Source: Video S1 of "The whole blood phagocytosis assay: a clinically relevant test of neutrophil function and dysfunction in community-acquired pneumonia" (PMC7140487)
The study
The authors refine a flow-cytometry assay of neutrophil function in human whole blood. Blood is incubated with intraphagosomal reporter beads carrying two fluorophores: a calibrator (Pacific Blue) and a reporter of oxidation (FITC). The assay is applied to blood from healthy volunteers, pneumonia patients and respiratory outpatients.

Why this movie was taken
It is an illustrative confocal time-lapse to accompany the flow cytometry, looking directly at blood neutrophils and beads together. Single panel, with a grey image that looks like transmitted light and a blue fluorescence overlay. Blue is probably the Pacific Blue calibrator on the beads, but the channels are not stated for the movie; the origin of any blue signal in the cells is also not stated. Donor, stimulation and time since bead addition are not given. 80 frames; the printed clock runs from 0 to 01:13.685, read as min:s, so about 0.93 s per frame if evenly spaced. Scale bar 10 µm.

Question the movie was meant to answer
Do neutrophils and reporter beads interact during the assay, and if so, how does any interaction look over time?

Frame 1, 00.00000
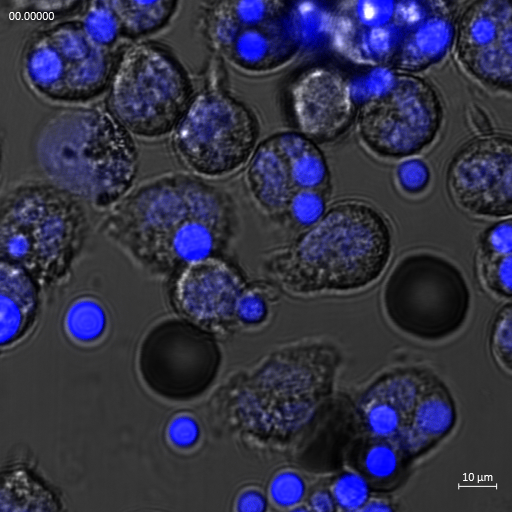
Neutrophils are the fast-acting phagocytes of blood. From other work, surface receptors, including those for antibody and complement, bind a particle, actin pushes the membrane around it as a cup, and the cup seals into a phagosome. NADPH oxidase then assembles on the phagosome membrane and generates oxidants inside. The reporter beads exploit this: FITC reports oxidation, while Pacific Blue serves as a reference. With no FITC channel evident here, the movie can probe contact and uptake, but not the burst.

Uptake appears well advanced. Several granular cells hold one or more beads within their outlines, often beside the nucleus, although one optical plane cannot prove that every bead is enclosed. One cell near the centre has a bead at its edge inside a thin membrane bulge, possibly a phagocytic cup. Free beads remain, including one just beyond a bead-adjacent cell's margin (close-up), a candidate for capture. A bright, rounded, bead-free cell beside that same cell probably sits at a different height.

The weaker signal fills lobed, nucleus-like regions, suggesting a DNA dye, though autofluorescence or bleed-through is possible. Rounded cells sit beside spread, irregular ones that are probably crawling. One cell has a smooth, swollen nucleus-like region beside a granular crescent: perhaps a damaged cell with a decondensed nucleus, or a cell lying partly above the focal plane.

The dark spheres are probably light-absorbing red cells. They are as wide as the neutrophils and nearly three times as wide as most beads. Human red cells are 6–8 µm across (PMC9960998), so the printed bar, which would make them about 21 µm, probably overstates lengths about threefold. I therefore give distances in bead widths.

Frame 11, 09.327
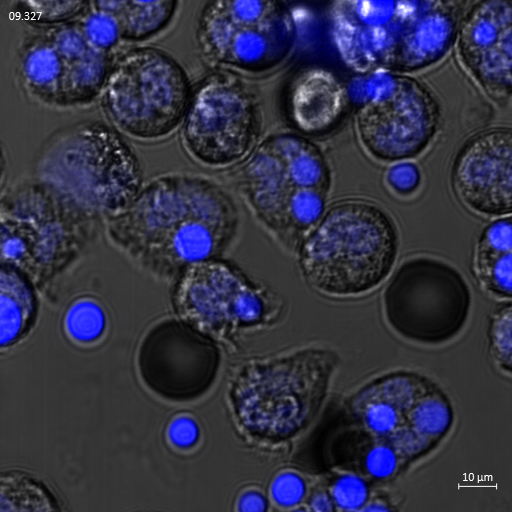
The neutrophils are rapidly remodelling, with cortical actin probably pushing out thin sheets while actomyosin pulls other margins in. The clearest bead interaction is in the central cell with the possible cup. Its bead hardly moves, yet granular cytoplasm thickens around it and extends beyond it as a pointed tip. This strengthens the case for engulfment, with membrane wrapping the particle rather than the bead being drawn inward, although sealing remains unproven.

The two-bead neutrophil spreads a thin sheet past its lower bead, so a phagocyte carrying this load still protrudes. Its bead-free neighbour withdraws its tapered end over several seconds and becomes rounder; another cell, below the upper loaded cell, loses its narrow stalk. The nearby candidate bead shifts by about a third of its width and is still free, consistent with drift rather than capture.

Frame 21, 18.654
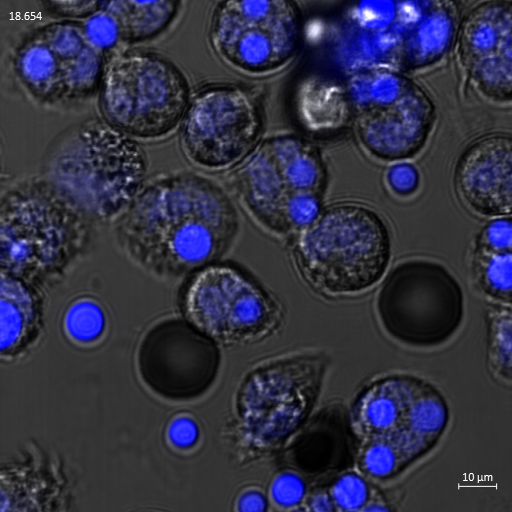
The central neutrophil now looks close to completing engulfment. Its pointed tip shortens and broadens, and granular cytoplasm forms a rounded margin beyond the bead, which stays almost in place while the cell reshapes around it. Actin probably drove the wrapping, with cortical contraction then smoothing the outline, although one optical plane cannot show that the phagosome has sealed.

Loaded cells remain motile. The two-bead cell draws back the thin sheet it had pushed past its lower bead, so that protrusion was temporary. In the cell at the top, both beads shift along with the cell body, as expected for internalised or firmly bound cargo. The three-bead cell's outline now follows its lowest bead more clearly, mainly because a dark body that overlapped this bead, probably a red cell, slides away; this is unmasking, not new uptake.

Bead-free cells are active too: one frays into small projections along the side opposite its pointed end, and another near the edge becomes strongly ruffled. The candidate free bead is still uncaptured, so proximity alone has not triggered uptake.

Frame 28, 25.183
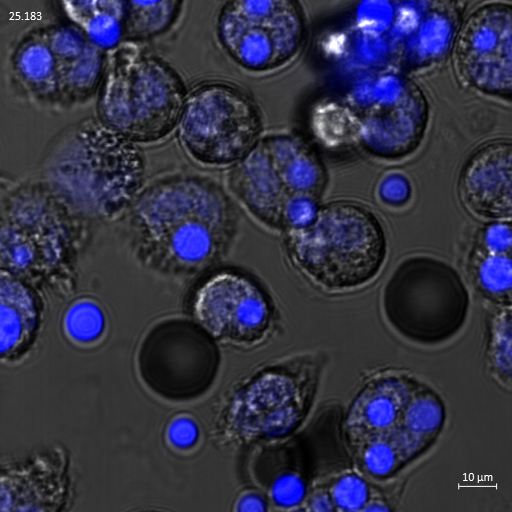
Two neutrophils now seem to press on one bead. The bead-free neighbour of the two-bead cell abuts that cell's lower bead, and over several seconds its margin becomes notched around the bead while its nucleus-like region reshapes. The bead barely moves, so this may be actin-driven spreading over a partly exposed bead, though simple crowding or overlap between cells could look similar. This bead, so far counted in the two-bead cell's load, may be only partly enclosed.

The central neutrophil keeps compacting: its rear margin ends about a quarter of a bead width further from the neighbouring dark sphere, after rocking toward it and back at about 20–21 s, and its tip shrinks while the bead shifts little. This fits cortical contraction gathering the cell around its cargo.

A bead-free neutrophil at upper left pushes out a bright, narrow projection toward a cluster holding a bead, without visible capture. The bright, rounded cell at upper right moves toward its bead-carrying neighbour and a granular bridge forms between them, so leukocytes here also contact each other. The candidate free bead drifts about half its width, widening its gap from the cell above, which weakens the case for capture by that cell.

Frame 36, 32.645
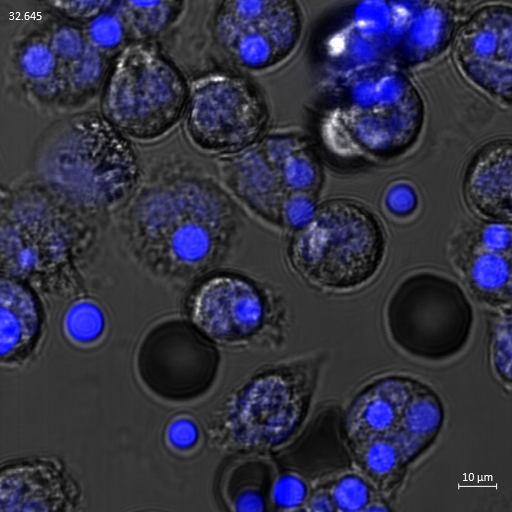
The two cells at the shared bead stay in contact, but the bead is not transferred. Over about 3 s the bright structure overlying the bead's near side clears, and the bead-free neighbour rounds up beside it; its margin still abuts the bead, and a small bright spot forms at the contact. The bead stays almost fixed against the two-bead cell. Competition is therefore unproven, and adhesion, pressing or partial overlap between cells all remain possible.

The central neutrophil protrudes again. A smooth, dense margin now follows the bead's outer side, and a thin, ruffled sheet spreads beyond it. Actin probably drives this new protrusion after the earlier contraction, showing that a cell with a nearly or fully enclosed bead can still reshape.

The bead-free cell above the two-bead cell shifts nearly half a bead width away from it, with a bright rim at its front, consistent with crawling. The upper-left projection broadens without capturing the bead. At upper right the bright, rounded cell and its bead-carrying neighbour overlap, with a sharp boundary still between them, so they appear stacked rather than fused. The candidate free bead and the nearby dark sphere drift the same way, supporting passive movement.

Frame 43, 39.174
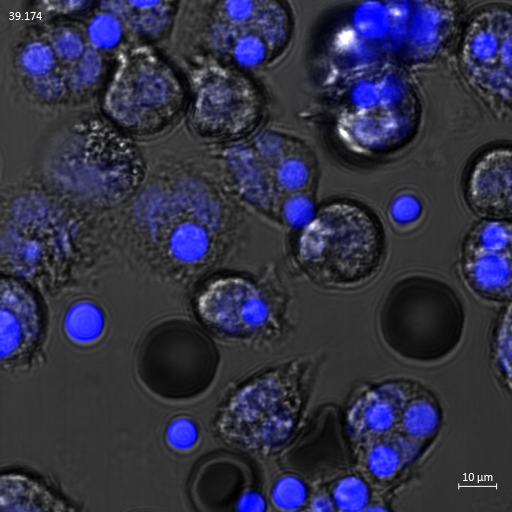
The central neutrophil now carries its bead as it moves. Its rear margin pulls about a third of a bead width away from the dark sphere and the bead shifts about a quarter of its width the same way, toward the ruffled sheet. Earlier the cell reshaped around a nearly fixed bead, so this strengthens the case for internalised or firmly held cargo. Actin at the front and contraction at the rear probably drive the shift.

The two-bead cell treats its beads differently: its nuclear lobes and upper bead shift away from the contact with its neighbour, while the lower bead stays put and the neighbour's margin brightens against it. The lower bead may be held only at the edge, perhaps tethered to the neighbour or the glass. Many beads brighten together for a few frames at the end, so focus may contribute to the brighter margins.

The neutrophil with the largest enclosed bead and the loaded cell beside it begin to spread thin granular sheets toward the gap between them, so loaded phagocytes can still flatten. The bead-free cell above the two-bead cell pushes ruffles toward the upper loaded cell. At upper right the bright, rounded cell is reduced to a crescent behind its bead-carrying neighbour, probably because they overlap, and a thin spike appears beside the pair. The candidate bead and dark sphere now move in different directions, so a shared current no longer explains both.

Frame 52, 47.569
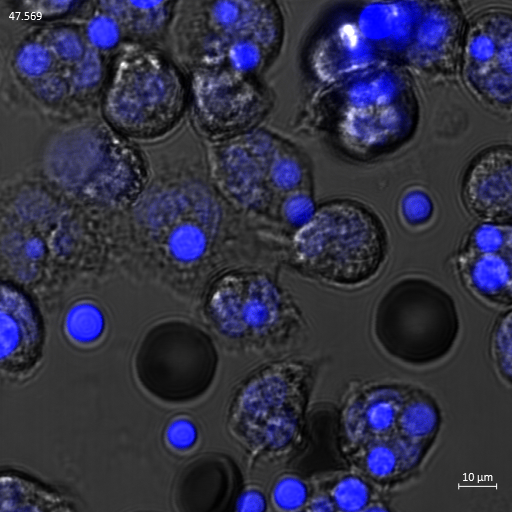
The central neutrophil moves its body past its bead instead of dragging it. The rear margin advances by nearly half a bead width while the bead stays put, so nuclear lobes now flank it and granular cytoplasm surrounds it. This supports an enclosed bead, with contractile flow probably rearranging nucleus and cytoplasm around it.

The upper loaded cell and the bead-free cell below it meet. The loaded cell's beads shift toward that side, and the bead-free cell's margin caves in around the lower bead, with bright ruffles beside it. Nothing is transferred; deformation by a moving, loaded neighbour explains this as well as probing.

Beside the two-bead cell, the bead-free neighbour sends thin streaks out beneath the shared bead, still without taking it. The loaded neutrophil with the largest bead and its loaded neighbour keep spreading, and their thin sheets now reach across much of the gap between them. The frayed bead-free cell below the central one puts out a thin stalk toward a free bead but does not reach it. In the upper-right cluster, the spike broadens into a ruffled fringe, so it was probably not just a retraction fibre.

One dark body turns from a ring to a folded oval and another narrows between neutrophils, the deformability expected of red cells.

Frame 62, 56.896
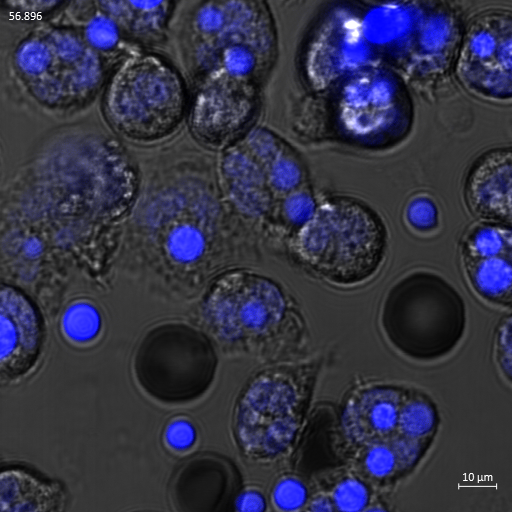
The clearest new interaction is a bead-free neutrophil reaching for the bead lodged beside the upper-left loaded cell. Its ruffled top condenses into a thin, bright process that lengthens over several seconds and reaches the bead's edge, probably driven by actin. The bead does not move and no cup forms, so this is apparent contact, not uptake. A second bead-free cell, already touching the upper loaded cell's lower bead, brightens against that bead for about 3 s and then dims, probably a transient ruffle.

The shared bead also stays put. Its bead-free neighbour gathers in its streaks and develops a bright spot at its margin next to the bead, perhaps a small ruffle or renewed probing. The two-bead cell narrows and its nuclear lobes separate clearly, suggesting that its flexible nucleus rearranges as the cell reshapes, although focus may contribute. The frayed cell's first stalk disappears.

In the upper-right cluster, the fringe spreads into a broad granular sheet, confirming active protrusion. Thin sheets now fill the gap between the two spread, loaded neutrophils at left.

The cell with the swollen nucleus-like region loses that region's smooth outline, mostly in the last few seconds, as granules appear across it and the signal becomes diffuse. Nuclear breakdown is possible, but flattening onto the glass, overlap with its neighbour or a focus change would look similar.

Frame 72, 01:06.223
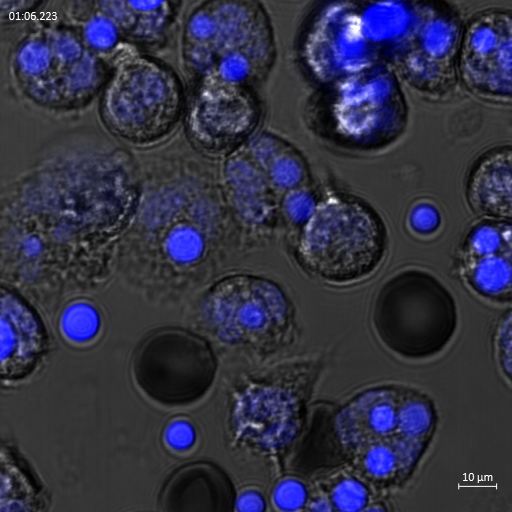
The bead-free neutrophil at upper left strengthens its contact with the lodged bead: its thin process becomes a short, broad, granular neck abutting the bead. Actin may be widening a probe into a larger contact, but the bead scarcely moves and no cup encloses it, so uptake remains unproven.

The neighbour of the shared bead keeps its body round while its bright marginal spot grows into a small spike beside the bead. The spot's persistence and growth suggest a local protrusion rather than flicker, again without capture.

Elsewhere neutrophils retract. The central cell draws in much of its ruffled sheet while its bead stays inside, and the upper-right cluster's granular sheet gathers into a compact, dark margin late in the interval. The bead-free cell below the central one becomes rounder and frayed within a few seconds, leaving a veil above, and a new thin stalk grows from its lower side almost to a free bead. The stalk lengthens while the body margin stays nearly still, so it is more likely a probe than a fibre left by retraction.

The swollen nucleus-like region grows grainier still, as its granular margin spreads; flattening and focus remain alternatives to nuclear breakdown.

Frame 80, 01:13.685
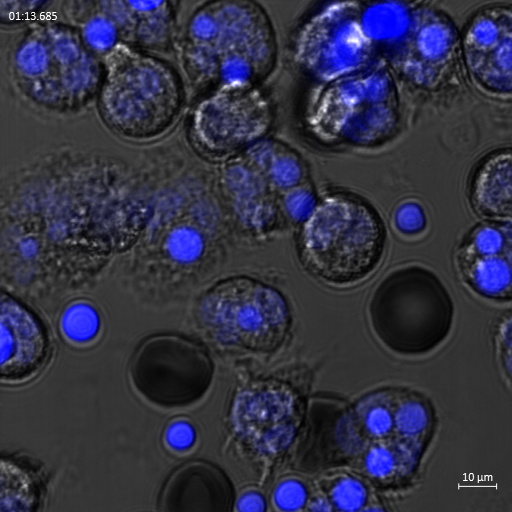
The neutrophils keep probing and remodelling, but no free bead is visibly captured before the movie ends. At upper left, the bright neck holds against the lodged bead and the cell tapers into it, suggesting stable adhesion without a cup. Beside the shared bead, the neighbour's spike first lengthens and then almost vanishes in the last seconds, so that protrusion was transient. The bead-free cell below the upper loaded cell enlarges in outline, and its granular edge brightens again against that cell's lower bead, renewing a contact they already had.

The central neutrophil rounds up as its sheet retracts, with the bead still inside. The frayed cell's stalk swings between two beads without gripping either. In the upper-right cluster, a bright granular body and the bead-carrying cell's nuclear region become distinct side by side within about 3 s, with a sharp line between them. They are probably two overlapping cells sliding apart or coming into focus.

The cell with the swollen nucleus-like region spreads between its two loaded neighbours and its granules flatten into a broad patch; settling and flattening onto the glass fit at least as well as nuclear breakdown. The candidate bead moves about half its width toward the shared bead's neighbour, and the nearby dark sphere shifts slightly the same way; no process reaches the bead, so drift is likely.

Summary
Neutrophils bind a particle through surface receptors, wrap it in actin-driven membrane and seal it in a phagosome, where NADPH oxidase makes oxidants (known from other work). At clock 0 several neutrophils already appear to hold beads. The central cell has a bead in a thin bulge at its edge. By 18.7 s granular cytoplasm forms a rounded margin beyond this bead, consistent with late engulfment. By about 39 s bead and cell have shifted together as a ruffled sheet spreads ahead; by 47–57 s nuclear lobes flank the bead, and by 73.7 s the sheet has largely retracted and the cell is rounder. Two loaded cells spread thin sheets that fill the gap between them from about 35 to 57 s. Loaded cells therefore keep protruding and contracting.

Bead-free cells probe without visible uptake. One stays pressed against a bead held by its neighbour from about 18 s to the end, with its margin notched and bright spots coming and going. Another extends a process to a lodged bead at 57 s, which becomes a broad neck that persists to the end. A third brightens twice against a loaded cell's bead, near 53 s and at 73.7 s. A stalk grows almost to a free bead at about 65 s without gripping it. Contact did not produce visible capture in this window, but single neutrophils took about 1–2 min to engulf complement-coated beads in other work (PMC9822988), so 74 s could miss slower uptake.

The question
Partly. Neutrophils and beads clearly interact: several cells carry beads within their outlines throughout, and neutrophils reshape around beads they touch. The central cell is the best evidence, progressing from an edge bead (0) to one surrounded by cytoplasm (18.7 s), moving with the cell (39.2 s) and lying between nuclear lobes (56.9 s). The neck at upper left (56.9 and 73.7 s) shows apparent contact without uptake. No free bead is followed from first contact to enclosure, and one optical plane cannot prove sealing or exclude overlap. Without an evident FITC channel, the movie says nothing about oxidation inside phagosomes.

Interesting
1. Nuclear lobes come to flank the central cell's bead (39–57 s). Cytoskeletal flow may reposition the flexible nucleus around cargo. Moderately sure of the rearrangement, unsure of the mechanism. Test with z-stacks, nuclear and membrane dyes, and myosin inhibition.

2. A cell with a smooth, swollen nucleus-like region at clock 0 becomes grainy from about 55 s and spreads between its loaded neighbours by 73.7 s. A cell settling and flattening from above the focal plane is the simplest reading. Nuclear decondensation before extracellular trap release, or death, is less likely in so few seconds: with the common inducer PMA, traps are reported after 10 min to hours (PMC5423591). Low confidence. Test with z-stacks, a membrane-impermeant DNA dye, citrullinated histone H3 staining and longer imaging.

3. Dark bodies about as wide as neutrophils deform: one folds (by 57 s), another flattens slightly into an oval (73.7 s), and one reshapes between neutrophils. They are probably red cells. At 6–8 µm (PMC9960998), they would make most beads about 2–3 µm wide, whereas the printed bar makes the red cells about 21 µm and most beads about 8 µm, so the bar probably overstates lengths about threefold. Fairly sure of deformability and of the mismatch, moderately sure of identity. Test with a glycophorin A label and beads of known diameter.

